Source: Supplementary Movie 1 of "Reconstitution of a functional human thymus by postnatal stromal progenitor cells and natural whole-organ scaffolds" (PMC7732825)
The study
The authors isolate epithelial and interstitial cells from thymus tissue of children having heart surgery, grow them in culture, characterise them, and test them in decellularised rat thymus scaffolds, in vitro and in mice.

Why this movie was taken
It is part of the description of cultured thymic epithelial cells (TEC). It is a time-lapse of one clonal TEC colony. In this study TEC are grown on a feeder layer of lethally irradiated mouse fibroblasts (3T3-J2), so both cell types may be in view; no label in the frames tells them apart. Single panel, greyscale transmitted light (looks like phase contrast), no fluorescent marker. The methods give a Zeiss Axiovert 135 with a x10 objective for live imaging. Images were acquired over 4 days; the frame interval is not stated. No clock or scale bar is visible. Donor age and passage are not stated for this movie.

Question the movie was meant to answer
How do the cells of a TEC colony behave over several days in culture, in position, shape and number?

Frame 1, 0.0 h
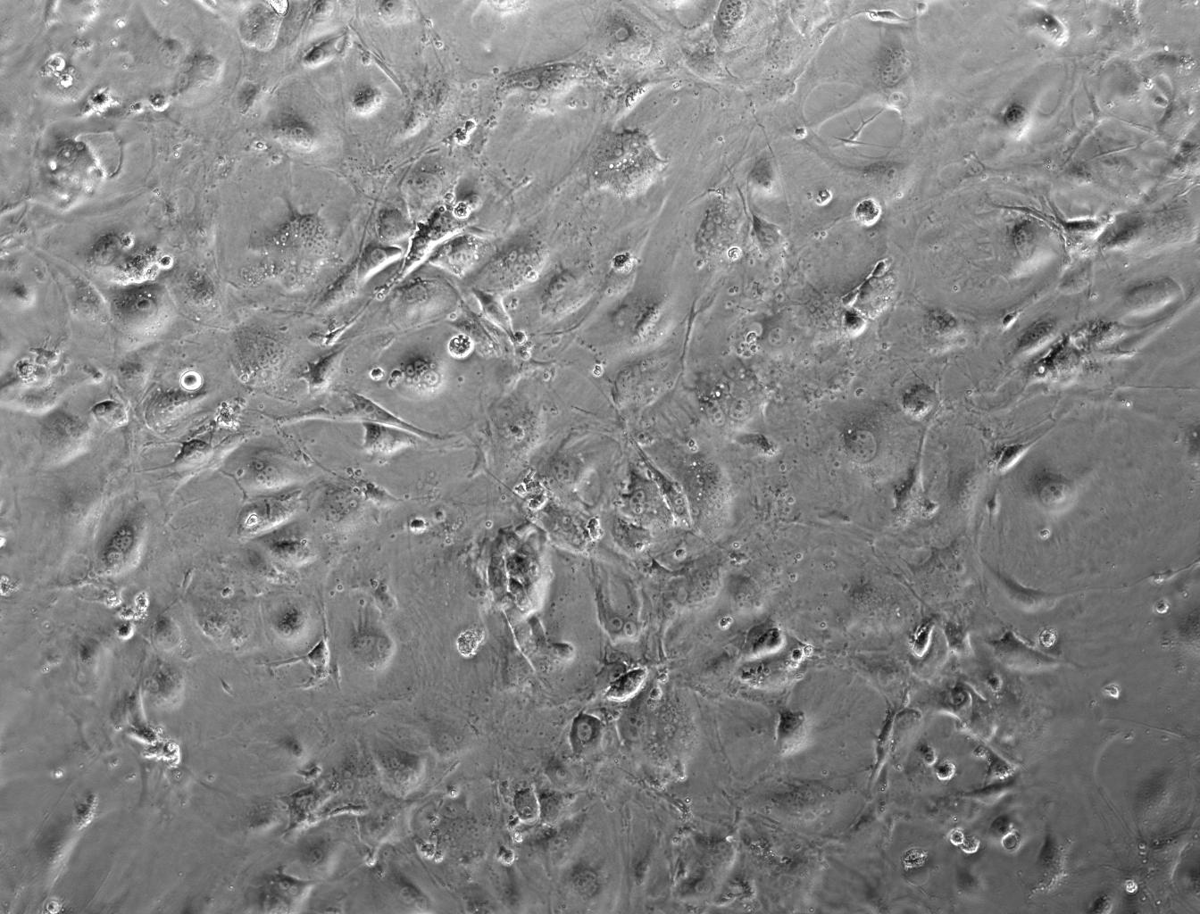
This culture pairs two cell populations: human thymic epithelial cells, which form the colony, and mouse 3T3-J2 fibroblasts, whose DNA has been so damaged by irradiation that they stay metabolically active but cannot sustain division. In related epithelial cultures, such as keratinocytes on the same feeder, the fibroblasts supply matrix and growth factors, while a single clonogenic epithelial cell attaches, divides and builds a colony that displaces them. In the thymus, TEC support and select developing T cells; here there are no thymocytes to instruct, so the movie probes the epithelial cells' own capacity to divide, move, change shape and keep contact with one another.

At the start the feeder dominates the surface. Very large, thinly spread cells with broad nuclei, prominent nucleoli and granular or vacuolated cytoplasm cover nearly all of it, as expected of cells that keep growing without dividing. Slender, thicker cells stretch between them, and rounded, refractile bodies and granular clumps suggest some cells are dying or detaching. One compact patch just below the centre of the field is the likely TEC colony: roughly eight to ten small, dark cells are packed so tightly against and over a narrow feeder cell that their outlines merge. Without a label, contracted fibroblasts cannot yet be excluded; later division and movement must decide.

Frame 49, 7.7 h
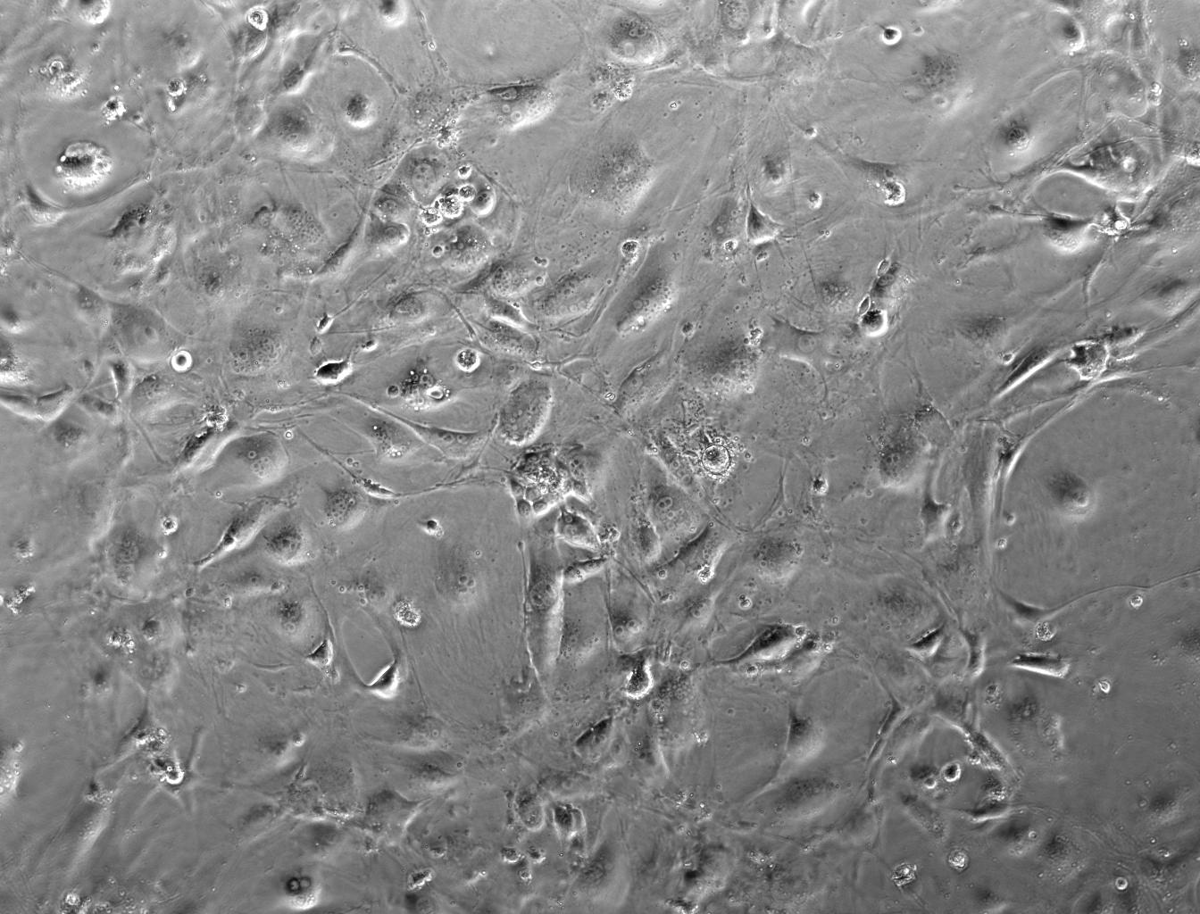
A small group of cells in the centre is moving and reshaping while most of it stays together, which makes it the best candidate for the TEC colony. The thick clump narrows, loosens by about 2.9 h into a flat patch with separate cell outlines, then gathers again about its own length away, against a small cluster already there. Two elongated cells have parted from its foot by about 1.3 h and travel as a close pair beside it for the rest of the interval, so some cells already move independently. Cells holding on to one another, probably through cadherin junctions, while actomyosin contracts and lamellipodia pull on the feeder matrix would explain the main group; contracting fibroblasts remain possible until it grows.

The large feeder cells mostly keep their places, as anchored, non-dividing cells should. Some cells are probably dying: spindle-shaped cells above the clump rounded into a refractile cluster early in the interval and have not respread, and right of the clump a patch turned abruptly granular near the end. I see no clear division, so this change is motility and cell loss, not demonstrable growth.

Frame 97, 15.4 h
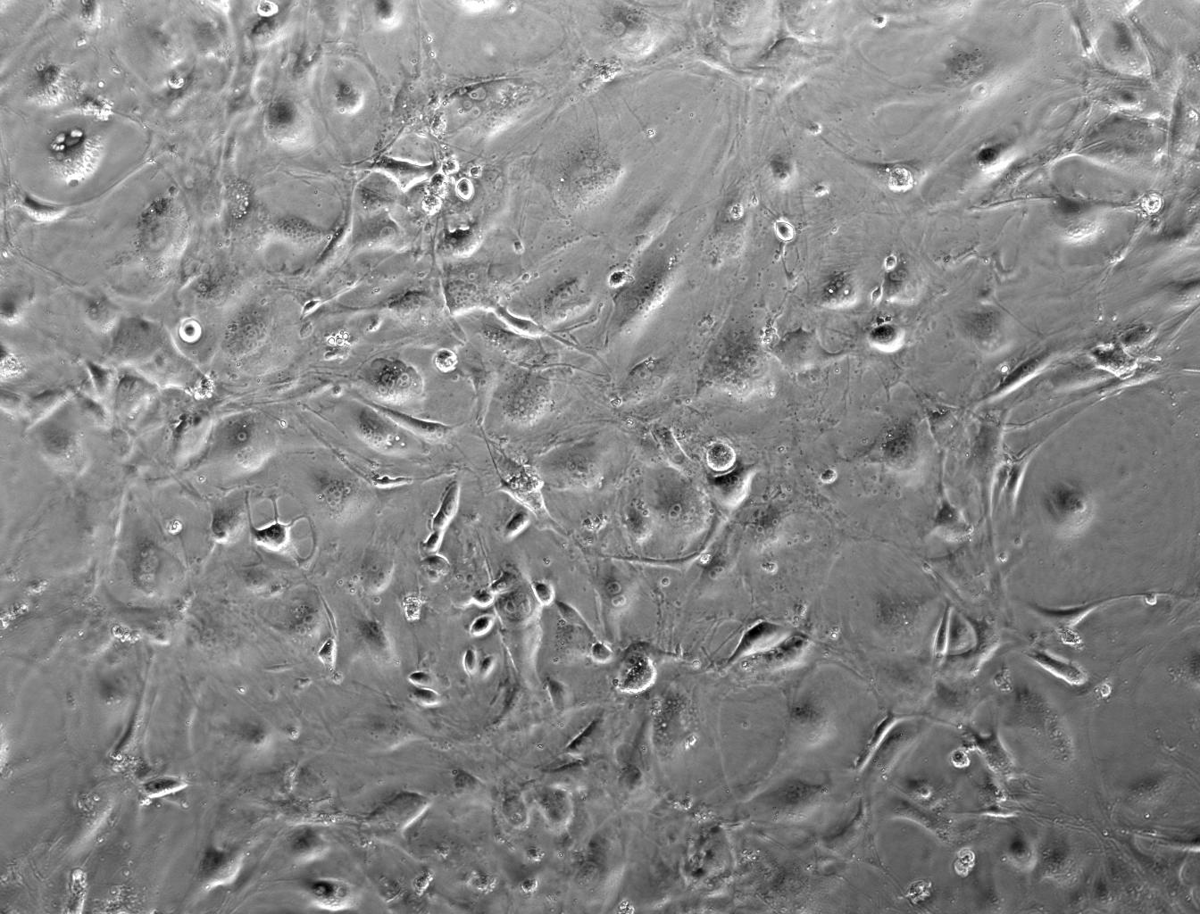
The candidate TEC group has lost its cohesion and is now dispersing as single cells, and it has begun to divide. The central clump holds until about 9 h. By about 10 h most of its cells have left as a tight cluster, and by 11.5 h that cluster has split. Separate oval or teardrop cells, each about as big as a feeder nucleus, then spread over the feeder, several of their own lengths from where they began, while others travel past the opposite side of the clump's remains. Their junctions are probably weak and quickly remade, so traction from each cell's protrusions outpulls them. Human thymic clones are known to include colonies of highly mobile 'scattered' cells, and most cultured TEC lack the adhesion molecule EpCAM (PMC10957394), so this scattering fits TEC. My 7.7 h emphasis on staying together was therefore too strong.

Between the two halves of the split cluster, one teardrop cell lies alone at 11.5 h, rounds into a bright sphere at 11.8 h and is two small joined cells at 12.2 h, which then stretch end to end and separate. With no neighbour arriving, this is a division. Small, mobile cells that divide are unlikely to be irradiated feeder fibroblasts, which favours TEC.

The granular patch has largely cleared, leaving a round refractile body, consistent with cell death.

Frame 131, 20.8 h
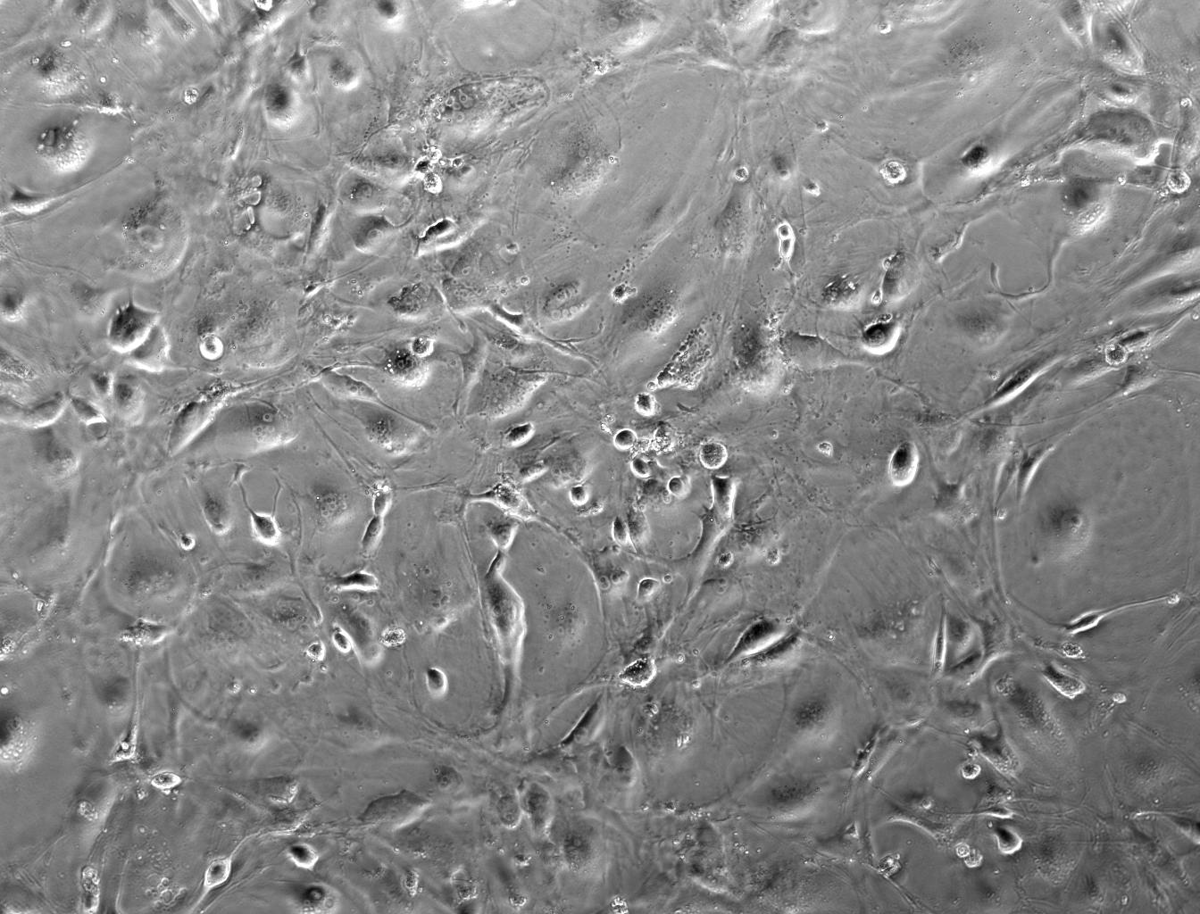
The candidate TEC are cycling between scattering and regrouping, so I read the dispersal at 15.4 h too strongly as lasting loss of cohesion. By about 17 h several small cells have gathered against a granular body above the central feeder cell. They then string out, and by about 20 h many have reassembled farther along, several of their own lengths away. A smaller group ends up on the opposite side of that feeder cell. Brief contacts that form and break between independently crawling cells would explain this, perhaps guided by the matrix or edges of the feeder. Because they collect beside debris, contaminating phagocytes are not excluded.

Some feeder cells are retracting: the central one narrows from a spread shape into a thick spindle, and another, to the far side of the regrouped cells, rounds into a refractile oval, probably losing adhesion. The small cells may be displacing or stressing them, but radiation damage alone could suffice. I cannot trace any clear division.

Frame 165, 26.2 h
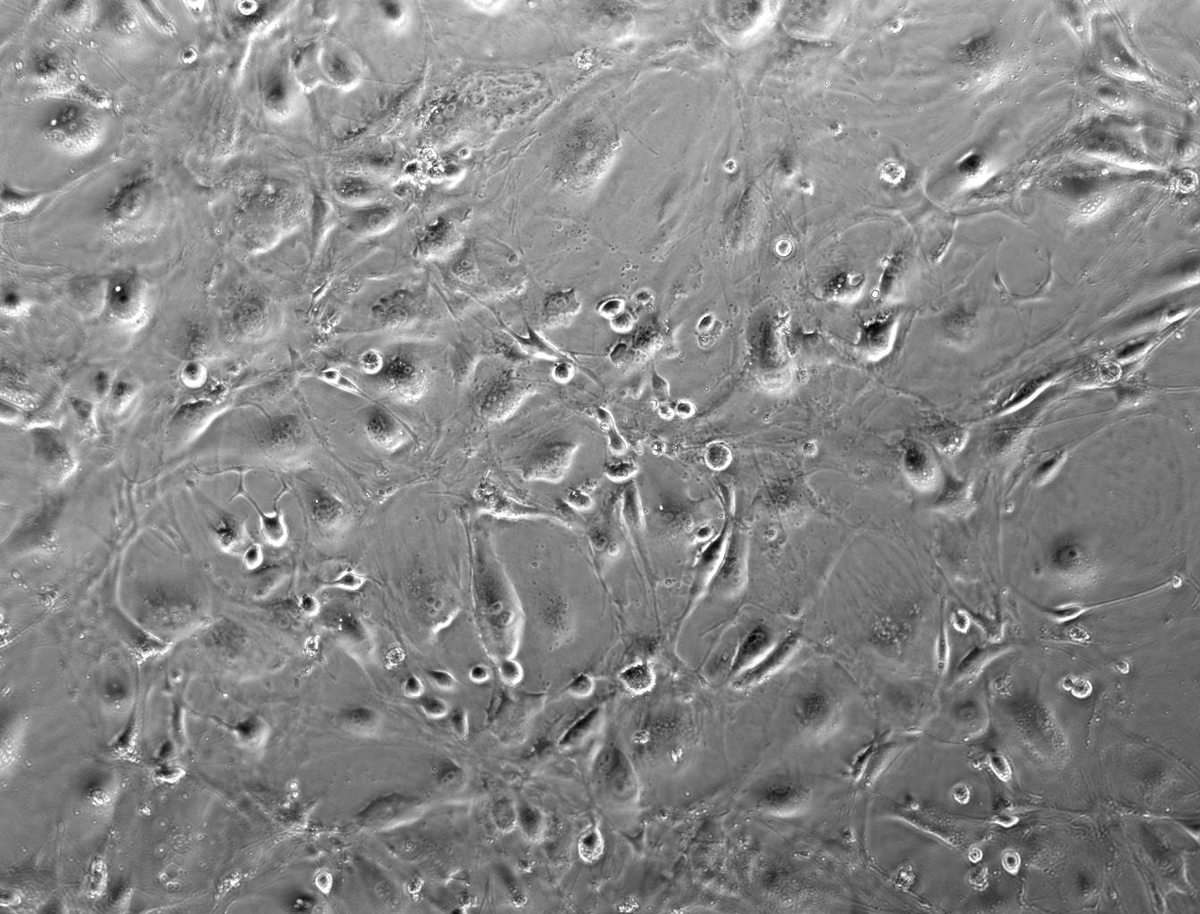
The candidate TEC complete another round of gathering and dispersal, which supports brief, reversible contacts between individually crawling cells. From the loose group beside the central feeder cell, many move to a neighbouring granular body and pack tightly against it by about 24.5 h. Within the next hour they stretch and fan out, and by 26.2 h they form several small clusters. Others collect at the opposite end of that feeder cell. Switching between rounded and elongated shapes probably reflects rapid actin remodelling and adhesion turnover. The granular body is largely gone after their visit, so debris uptake, by TEC or by contaminating phagocytes, remains possible.

Near that opposite end one small cell divides: it is a lone sphere at 23.7 and 24.0 h and is pinched into two lobes at 24.3 h, as in cytokinesis. The cleft appears within the rounded cell, while the nearest neighbours are still separate, so two cells meeting does not explain it.

I overread feeder retraction at 20.8 h: the central spindle has broadened and the refractile oval has flattened to show its nucleus, so both were reversible contractions.

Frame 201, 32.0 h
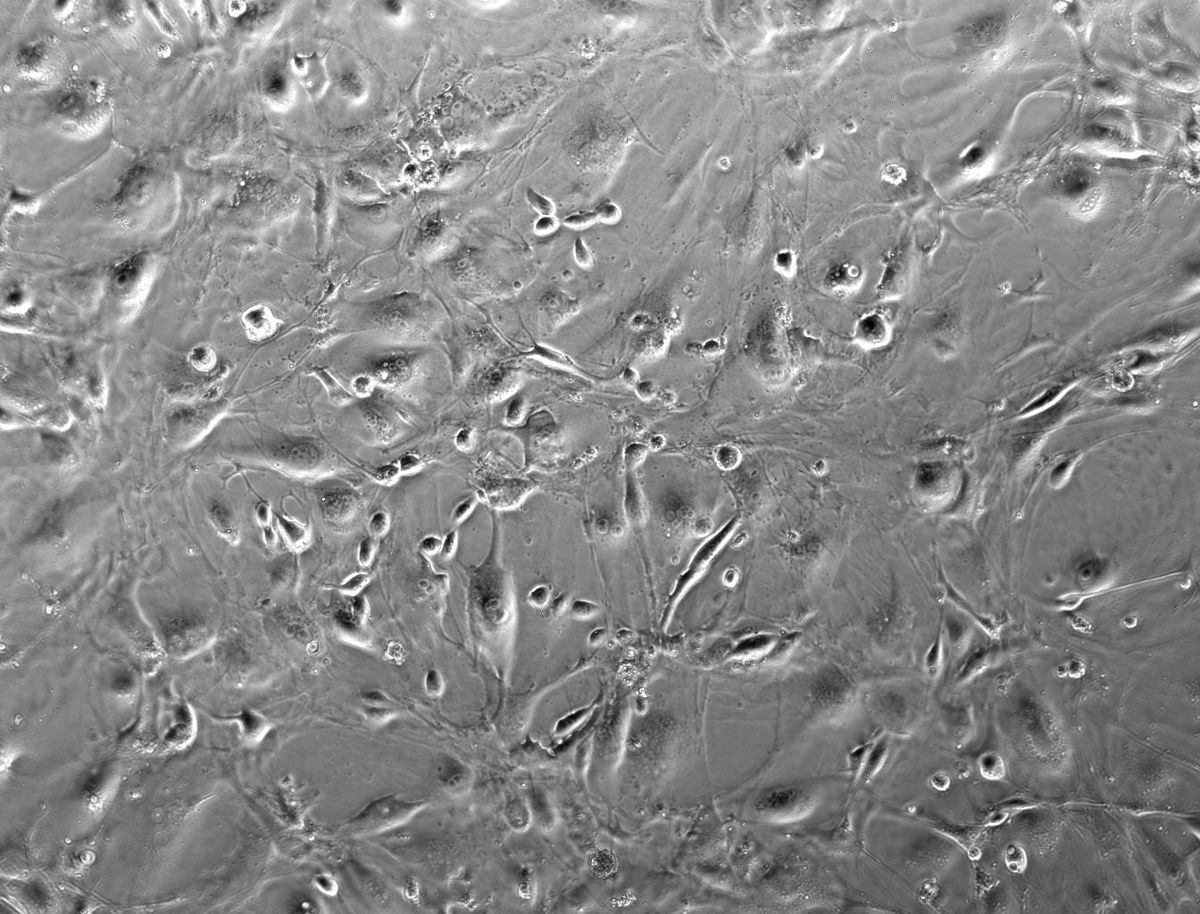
The candidate TEC are multiplying now as well as moving. At the far side of the central feeder cell's neighbours, one small cell is a bright sphere at 29.1 and 29.4 h, becomes a figure of eight at 29.8 h and two rounded cells at 30.1 h, which is mitotic rounding followed by cleavage. In the open area beside the central feeder cell another round cell at 28.2 h is a close pair at 28.5 h. More small cells also surround the central feeder cell, and division can supply them, although some may have moved in.

The group at that feeder cell's lower end disperses, and by 32 h many cells form short end-to-end chains along its sides, while another chain lies on the large feeder cell above. Linear contacts may reflect weak adhesion or following along shared matrix; a compact epithelial sheet has not formed.

Near the dispersing group, a rounded refractile cell gives way to granular debris by about 29 h, probably by dying, while small cells crowd it and then leave. Elsewhere, a spread, feeder-like cell abruptly rounds by 31 h; its fate remains open.

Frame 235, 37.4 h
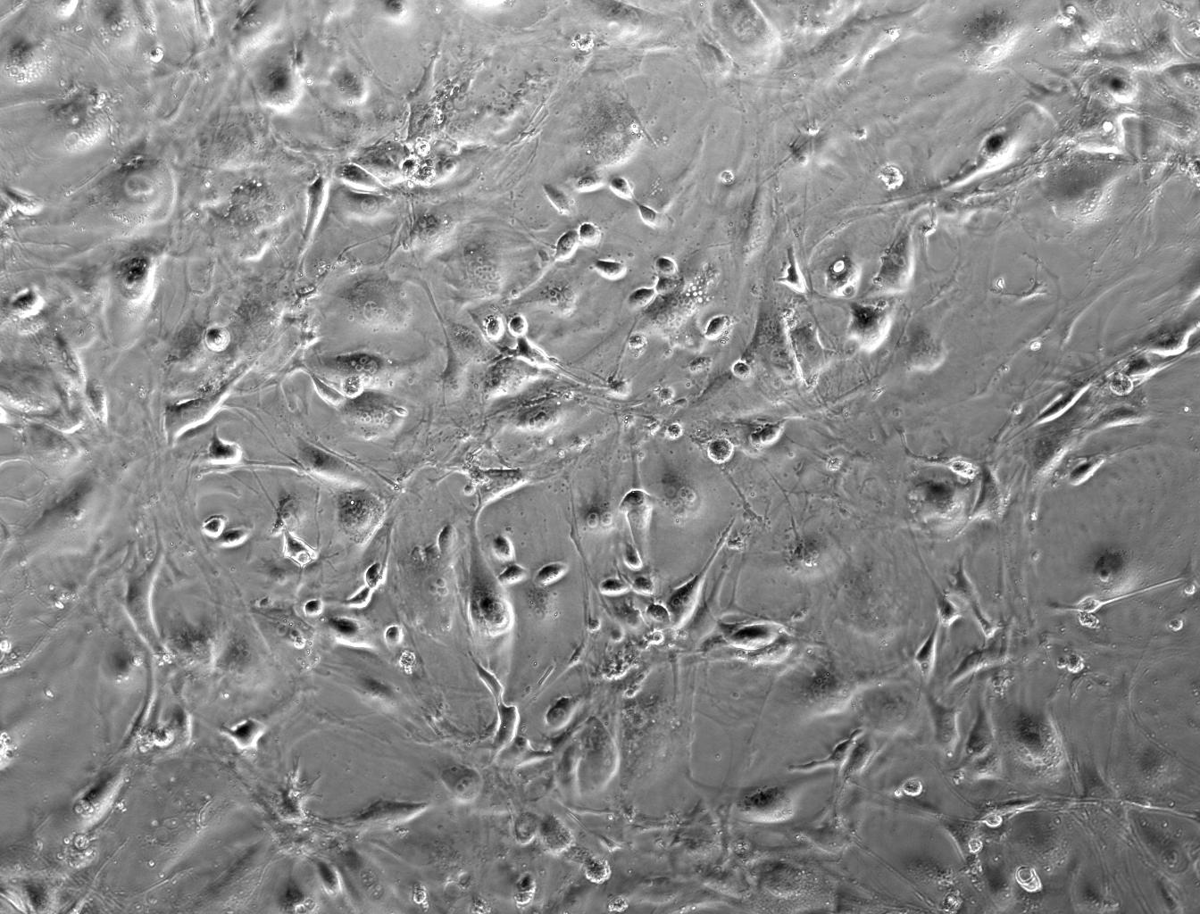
The candidate TEC remain a migratory population whose contacts keep forming and breaking, so the chains at 32 h were passing arrangements rather than the start of a sheet. Those beside the central feeder cell break up by about 34 h. Around 34.7 h, several small cells crowd an angular refractile body to one side of it, and within an hour or two most have left. Others gather along a spindle cell above, and by 37.4 h a new group packs against the granular clump past its lower end. Weak, rapidly remade adhesions still fit; repeated visits to damaged cells or debris keep phagocytes possible.

Large-cell rounding does not necessarily mean death. One refractile cell at the margin of this territory appears as two or more abutting bodies at 33 h, which then elongate and flatten. This suggests division, perhaps by a stromal cell or a feeder that escaped arrest, although arriving neighbours could mimic it. On the opposite margin, another rounded cell respreads, probably by restoring adhesion. I see no clear division of a small cell in this interval, so what changes here is mainly their arrangement.

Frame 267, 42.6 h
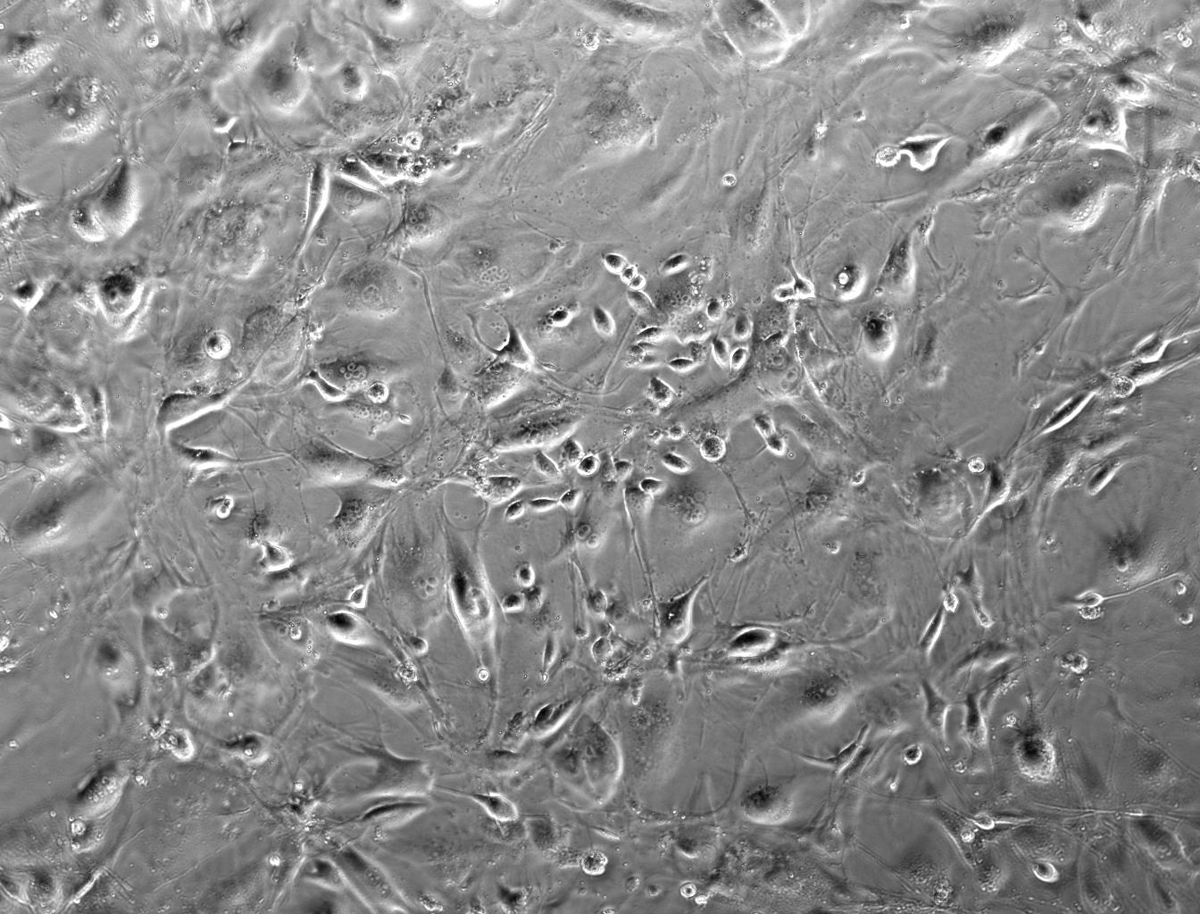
The candidate TEC have moved from the lower granular clump onto the feeder above, again by individual crawling with brief contacts. The group packed there at 37.4 h breaks up within about two hours. Cells string along a feeder margin by 40.8 h, and by 42.6 h more than a dozen crowd around the vacuolated feeder cell beyond it. Matrix or stiffer edges probably guide them; the gathering remains loose, not a sheet.

More small cells now occupy this central territory, and some of the touching pairs are daughters. A cell that is round at 38.1 to 38.4 h is a pair of smaller cells at 38.7 h, and one round at 40.0 h is two adjoining bodies at 40.3 h that draw apart end to end; others follow at 41.6 and 42.2 h. Multiplication therefore contributes, while some cells also arrive from the sides.

Far from this group, a large feeder-like cell retracts into a refractile body by 38.2 h, appears as two abutting bodies at 40.0 h, and respreads as two adjoining bodies. This strengthens the 37.4 h suggestion that some large cells still divide; irradiated fibroblasts can attempt a mitosis before arresting, and incomplete separation remains possible here.

